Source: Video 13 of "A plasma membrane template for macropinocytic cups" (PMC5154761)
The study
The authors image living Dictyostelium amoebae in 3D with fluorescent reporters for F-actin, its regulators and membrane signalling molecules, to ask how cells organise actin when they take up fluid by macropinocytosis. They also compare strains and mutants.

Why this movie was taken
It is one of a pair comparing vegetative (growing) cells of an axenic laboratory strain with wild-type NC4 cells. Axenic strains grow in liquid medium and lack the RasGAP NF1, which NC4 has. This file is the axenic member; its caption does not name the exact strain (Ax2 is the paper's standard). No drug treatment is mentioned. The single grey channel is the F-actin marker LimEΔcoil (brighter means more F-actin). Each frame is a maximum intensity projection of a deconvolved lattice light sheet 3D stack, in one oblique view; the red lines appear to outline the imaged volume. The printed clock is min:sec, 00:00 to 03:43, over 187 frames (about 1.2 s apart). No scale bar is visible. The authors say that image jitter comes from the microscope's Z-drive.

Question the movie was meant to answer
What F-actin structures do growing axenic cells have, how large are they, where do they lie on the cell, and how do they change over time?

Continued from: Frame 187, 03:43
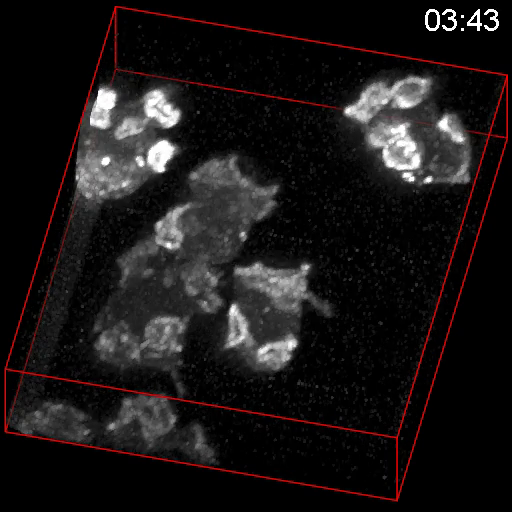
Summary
Growing Dictyostelium cells drink by raising circular, F-actin-rich ruffles. In other work, Ras/PIP3 patches set the cup interior while SCAR/WAVE and Arp2/3 build the rim (PMC7614961); this movie shows only the actin. At 00:00 one ruffle covers most of the central cell's visible face, while other cells carry several domains. The domains persist for tens of seconds while their actin is remodelled, then split, fade or re-form independently. The central cell's large domain breaks up between 00:34 and 00:49, leaving an oval that contracts to a compact ring by 01:02. The ring loses its actin by about 01:20, as expected for coat shedding or disassembly. The neighbour disperses its actin into puncta and spikes from 00:28 and regains localised ruffles by 01:20; its later round cup narrows from about 01:51 to a compact patch at 02:14 and fades by about 02:30. The four-patch cell disperses from 01:10 and rebuilds by 02:07. At 03:43 every cell with a clear view still carries ruffles, and the neighbour's lower domain has just split into two rimmed lobes.

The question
The movie answers partly. Axenic cells carry rimmed ruffles and cups, folded sheets, small puncta and thin spikes. Ruffles range from most of a cell's visible face (central cell, 00:00) to about a third of its width (its ring, 01:08). They lie at ends, on flanks and on visible faces, commonly two to four per cell (01:08, 03:16, 03:43), close to the mean of 2.7 PIP3 domains per axenic cell in other work (PMC7614961). Large domains last tens of seconds; small spots last seconds. Absolute size cannot be given without a scale bar. Projection hides cup depth and does not separate an upper-surface cup from a basal wave, and sealing is never visible. Background noise rises late, so early and late brightness should not be compared. The companion NC4 movie shows puncta, spikes and small clumped ruffles, with only occasional small rings and, in the frames compared, no domain covering most of a cell's face. That fits a role for NF1, whose loss gives outsized macropinosomes in other work (PMC4374526), but two movies of different strains cannot isolate one gene.

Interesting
1. Two cells switch reversibly between large ruffles and scattered puncta (neighbour 00:28–01:20; four-patch cell 01:10–02:07). Signalling patches may collapse and re-form, perhaps releasing shared actin. The switch is fairly certain, the cause is not. Imaging LimE with active-Ras and PIP3 reporters would show whether patch loss comes first.

2. Some rings narrow to a compact patch before losing F-actin (neighbour 00:45–01:00 and 01:51–02:30), while others fade with little shrinkage (central cell 01:08–01:20). The study's own cup-closure movie shows a narrowed cup become a filled disc that fades within about 35 s, so the narrowing cases are the best candidates for closure. The fading cases could be sealed macropinosomes shedding their coats or open cups disassembling in place. The actin loss is clear, but its meaning is not. Fluorescent dextran plus a membrane marker would show which rings trap fluid.

3. Spikes multiply around the neighbour after its ruffles break up (00:40–01:08), and vanish by 01:26 as a basin opens. Filopodia and cups may compete for actin or its regulators. Confidence is low, because the central cell's ruffle and spike coexist at 01:20. Measuring spikes after acute Arp2/3 inhibition, with formin and VASP mutants as comparison, would test this.

